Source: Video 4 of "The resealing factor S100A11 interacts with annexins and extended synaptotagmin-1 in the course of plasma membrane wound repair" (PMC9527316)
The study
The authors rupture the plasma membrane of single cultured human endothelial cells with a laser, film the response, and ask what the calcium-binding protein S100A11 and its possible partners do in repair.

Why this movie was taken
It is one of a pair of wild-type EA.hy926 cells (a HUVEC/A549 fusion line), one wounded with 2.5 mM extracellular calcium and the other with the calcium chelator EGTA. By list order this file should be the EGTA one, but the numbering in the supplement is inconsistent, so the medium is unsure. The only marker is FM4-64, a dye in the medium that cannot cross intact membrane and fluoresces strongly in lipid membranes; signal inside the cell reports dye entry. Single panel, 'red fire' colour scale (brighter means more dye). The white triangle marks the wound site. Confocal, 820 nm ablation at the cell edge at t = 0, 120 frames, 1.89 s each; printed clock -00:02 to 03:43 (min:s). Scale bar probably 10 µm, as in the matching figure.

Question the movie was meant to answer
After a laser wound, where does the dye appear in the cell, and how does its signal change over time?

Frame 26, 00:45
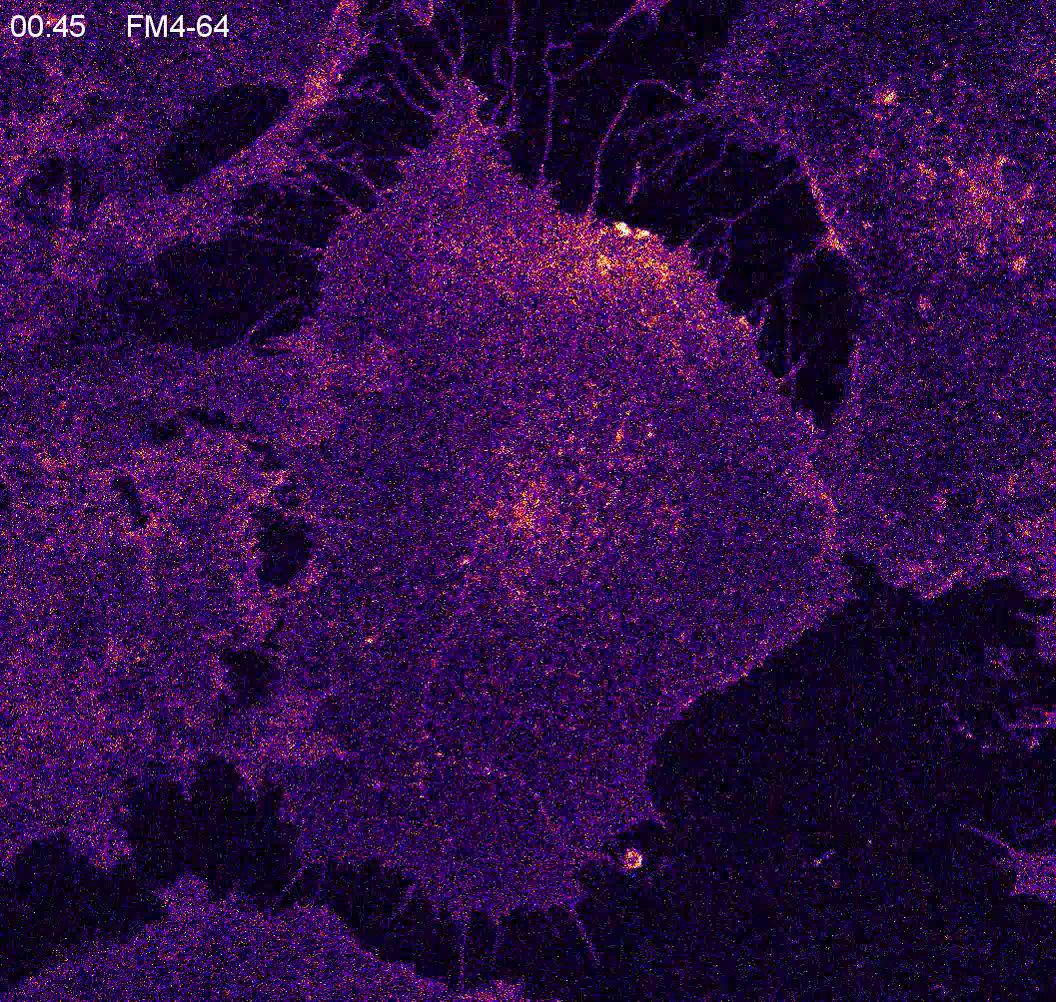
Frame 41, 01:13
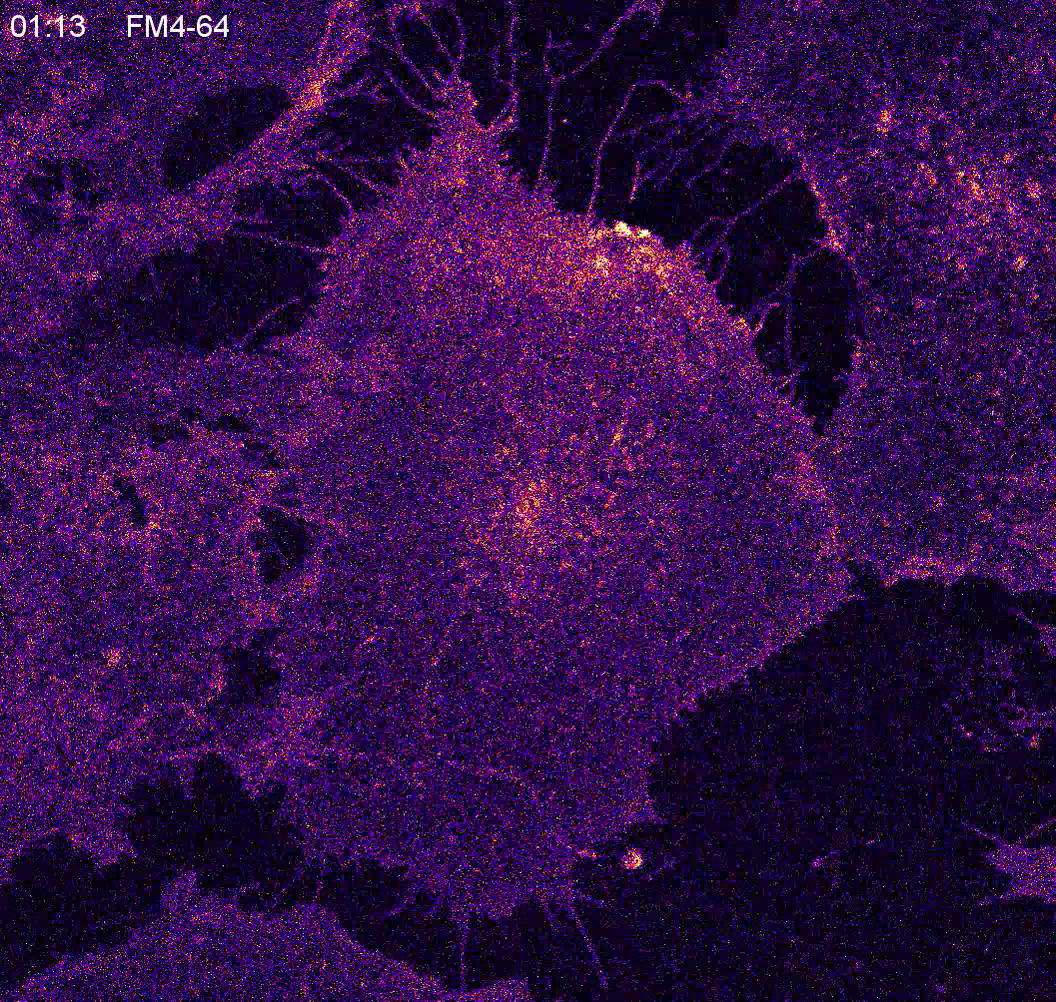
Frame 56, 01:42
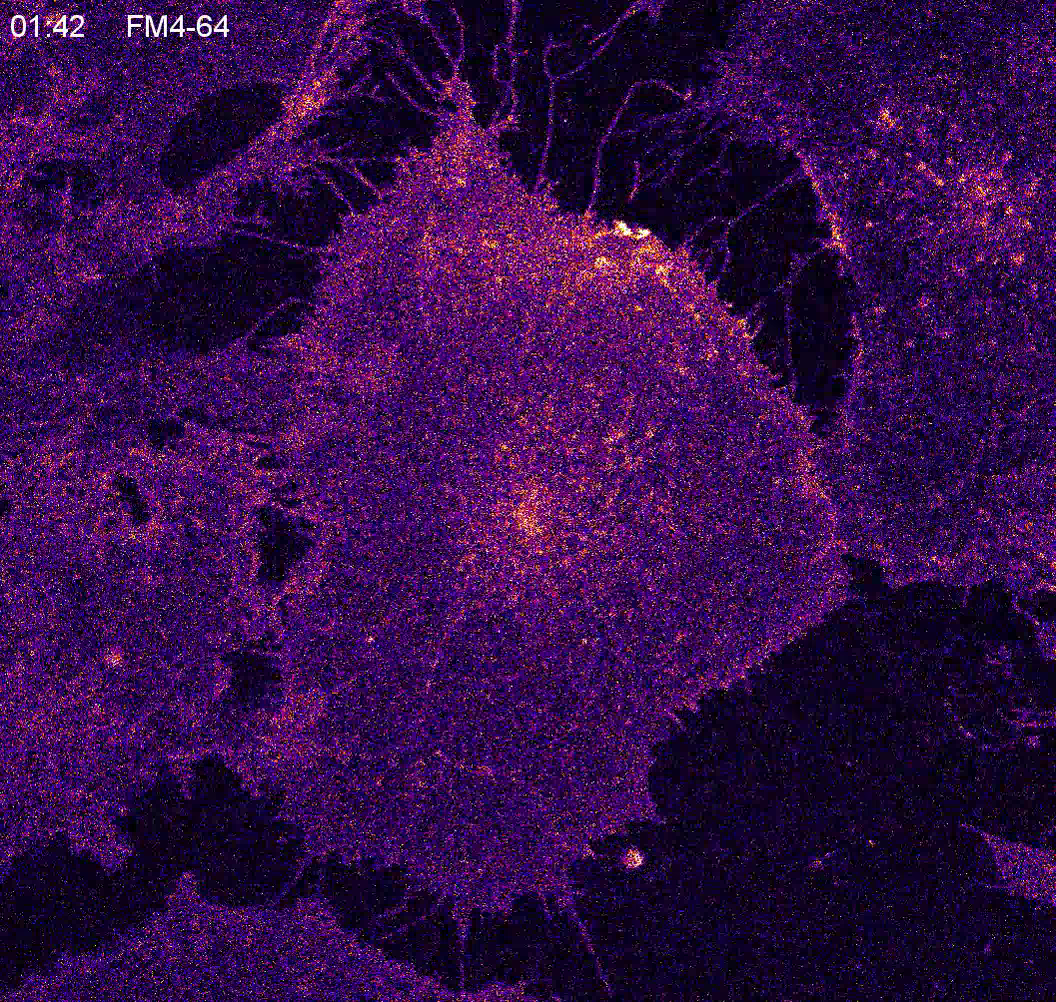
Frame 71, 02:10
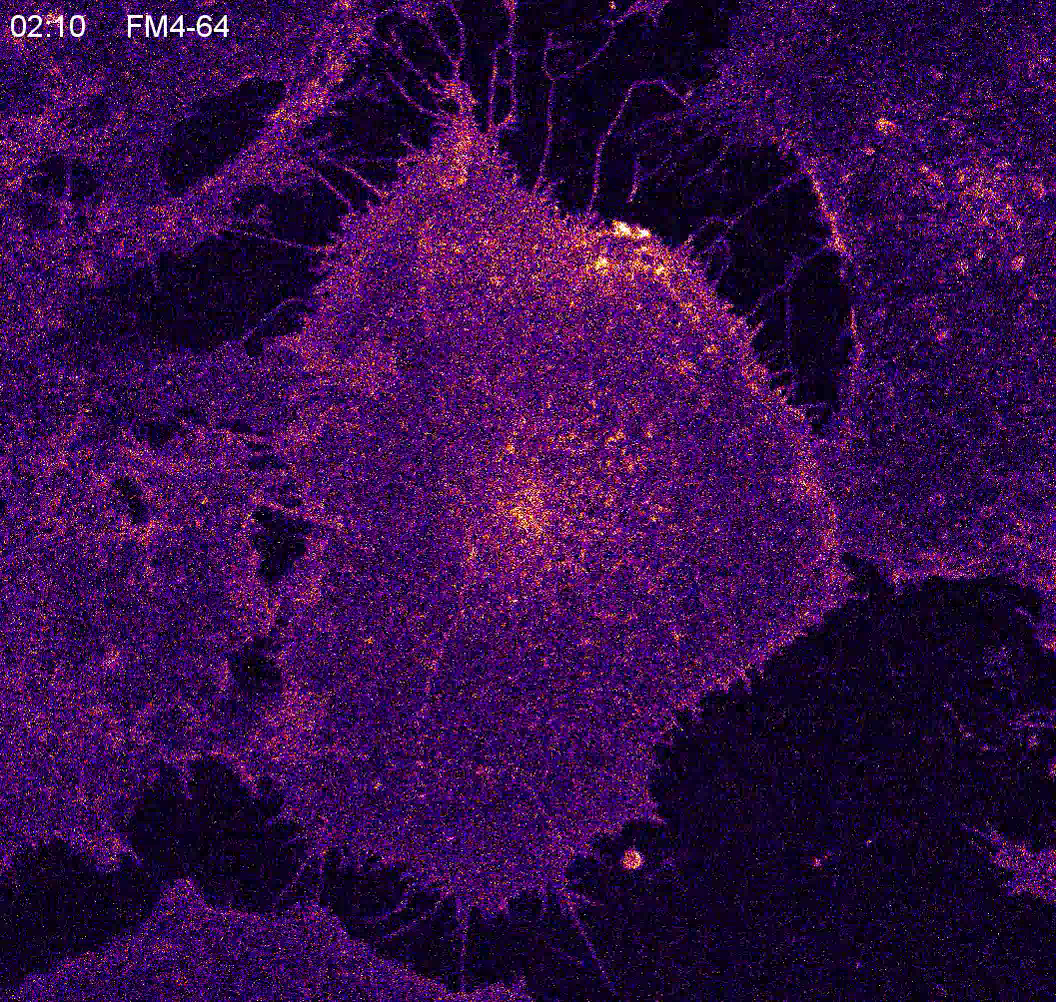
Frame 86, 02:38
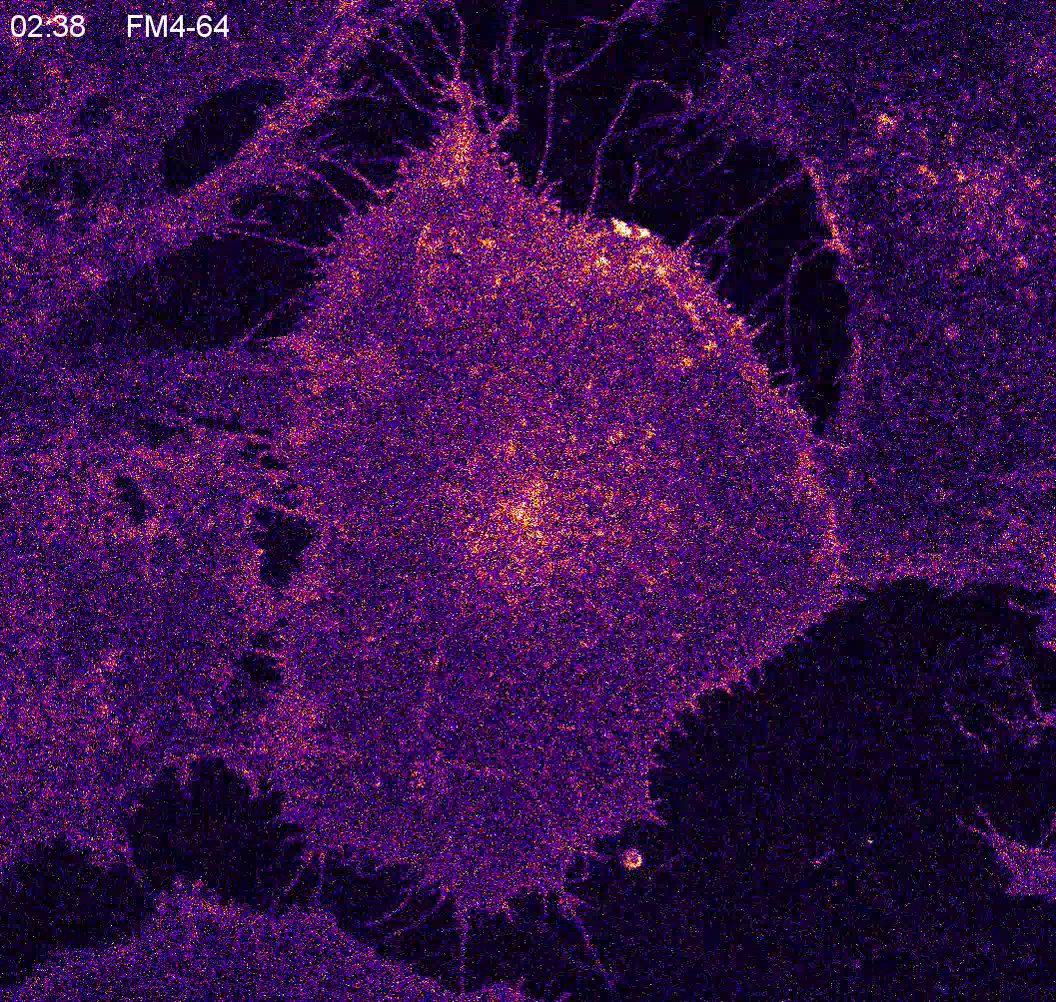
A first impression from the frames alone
The wounded cell's whole margin turns finely serrated while its neighbours' margins do not. Frames show the rather smooth outline of frames 1-11 becoming lined with short, fairly evenly spaced spikes. This is clear near the pointed tip by about frames 26-35, then along both flanks and the lower edges. Neighbours in the same medium and under the same scanning do not change this way, so the effect appears confined to the wounded cell. Inference: the cell's cortex changes globally after the hole opens. Possible causes are loss of cytosol and tension, small withdrawals between adhesions, filopodial growth, or dye reaching the inner leaflet and making existing spikes visible. The order, tip and wound flank before far edges, resembles the spread of dye. The change might therefore follow something entering or leaving through the hole and not a fast mechanical signal.

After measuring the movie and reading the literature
Unsealed wounded cell turns spiky around its edge
In one cell in calcium-free medium whose laser hole did not reseal, the margin tens of micrometres away went from smooth to spiky within about a minute, partly by pulling back and leaving strands and partly by pushing new thin spikes out, but only two of the four unsealed cells seen did this clearly.

What is untested comes first. There is no actin marker, sham cell, preloaded membrane marker or calcium reporter, and only one frame before the wound. Cause and spike type are therefore open, and the comparison across movies is partly unfavourable.

The observation itself holds. In frame averages the wounded cell passes from a smooth outline to short spikes by about 50-70 s and a serrated margin by two minutes. About 44 um from the wound, roughness rises from 1.04 to about 1.35; at the bottom, from 1.37 to about 2.0. Usable neighbour edges show no comparable sustained rise, although they ruffle and one fluctuates up to 1.64. Spike counts agree but are small.

Two processes are seen. At the bottom and upper left the body withdraws, leaving strands inside the old outline. At the lower right, spikes appear in places that were nearly background early (2%, or 11% by a second measure) and bright late. Since the outer membrane was already stained, dye entry alone cannot explain dark gaps or these spikes; at the left edge, where early signal was 24%, some may have existed before.

The order is mixed. Near margins tend to change before far ones, as the first reader thought, and dye arrives first at the tip, upper left and lower right. At both bottom edges, however, withdrawal starts 30-53 s before local dye rises. Local dye is thus not required there; a faster solute, pressure, tension or a signal could be.

Across movies, 2 of 4 unsealed cells show it clearly: this one and Video 9, a knockout in calcium that starts at about frame 60-70. Video 1, unsealed and dye-filled, stays smooth, and Video 2, in EGTA, is weak. Neither cell with confined dye (Videos 3, 13) gains spikes, though Video 13's margin also withdraws. An open hole is at most permissive, and genotype, calcium and hole size cannot be separated.

Figure S2 shows this very cell in EGTA, with the serrated edge visible but uncommented; the passages I searched do not describe it. The nearest paper opened reports filopodia in gasdermin-perforated macrophages, abolished by EGTA; a review describes filopodia-like protrusions at HeLa injury sites after 10-15 minutes. What is left as new is a fast, distant change with calcium chelated, in one cell. LifeAct with a preloaded membrane marker, sham irradiation, and several cells in each medium would decide it.

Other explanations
1. Dye merely reveals existing spikes. Against: lower-right sites near background early, dark gaps open inside the old outline, dimming control keeps the count, Video 1 brightens without spikes. For: early signal at the left edge was 24%, so some spikes there may have pre-existed. About 5% as the whole account.
2. Withdrawal only. Fits bottom and upper left; fails at lower right. About 12%.
3. Growth only. Fails where the margin withdraws. About 3%.
4. Focus or height change of the wounded cell alone. Drift is small, but no z data. About 5%.
5. EGTA alone or scanning light. Neighbours share both and do not serrate; a wound-by-EGTA interaction is open.
6. Order follows dye (first reader). Mixed: near-to-far order is partly supported, and dye leads at tip, upper left and lower right; but at both bottom edges withdrawal leads local dye by 30-53 s. Early bleaching (neighbours fall 136.7 to 117.5 by about frame 13) biases this fixed-threshold loss slightly upward; with the adaptive threshold the bottom body has still lost 2425 px at frames 37-42 while its contrast (90) is below its start (95). Fast small solutes remain compatible.

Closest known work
PMC11695261 (opened, passages) is nearest: gasdermin-D pores make macrophages erupt filopodia minutes before rupture. Same: perforated membrane, then filopodia around the cell. Differs: EGTA abolished them there; here spikes arise in EGTA after a laser hole, mixed with margin withdrawal. Left as new: that combination, in one cell.
PMC8509258 (opened, passages; review): filopodia-like protrusions at the injury site of HeLa cells, 10-15 min after injury. Here: distant from the wound, within about 1 min.
PMC6636100 (opened, passages): laser-wounded HeLa, F-actin at the wound; distant spikes not in the passages returned.
PMC9579038 (not opened; abstract): filopodium initiation requires tension release; a lead only.

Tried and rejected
Newly occupied area outside the outline: not discriminating, since neighbours score 1.5-4.2 um2 per 10 um against 1.1-2.5 in the wounded cell. Roughness at upper right and upper left: confounded by bridging fibres. 'New' half-times at bottom, bottom left, upper left and tip: noisy. Neighbour box botcell2: contaminated by wounded-cell filaments. Eight literature searches gave no whole-margin spikes after laser wounding (35 and 37 were ten searches in all; 37 found the pyroptosis paper); titles and abstracts only.

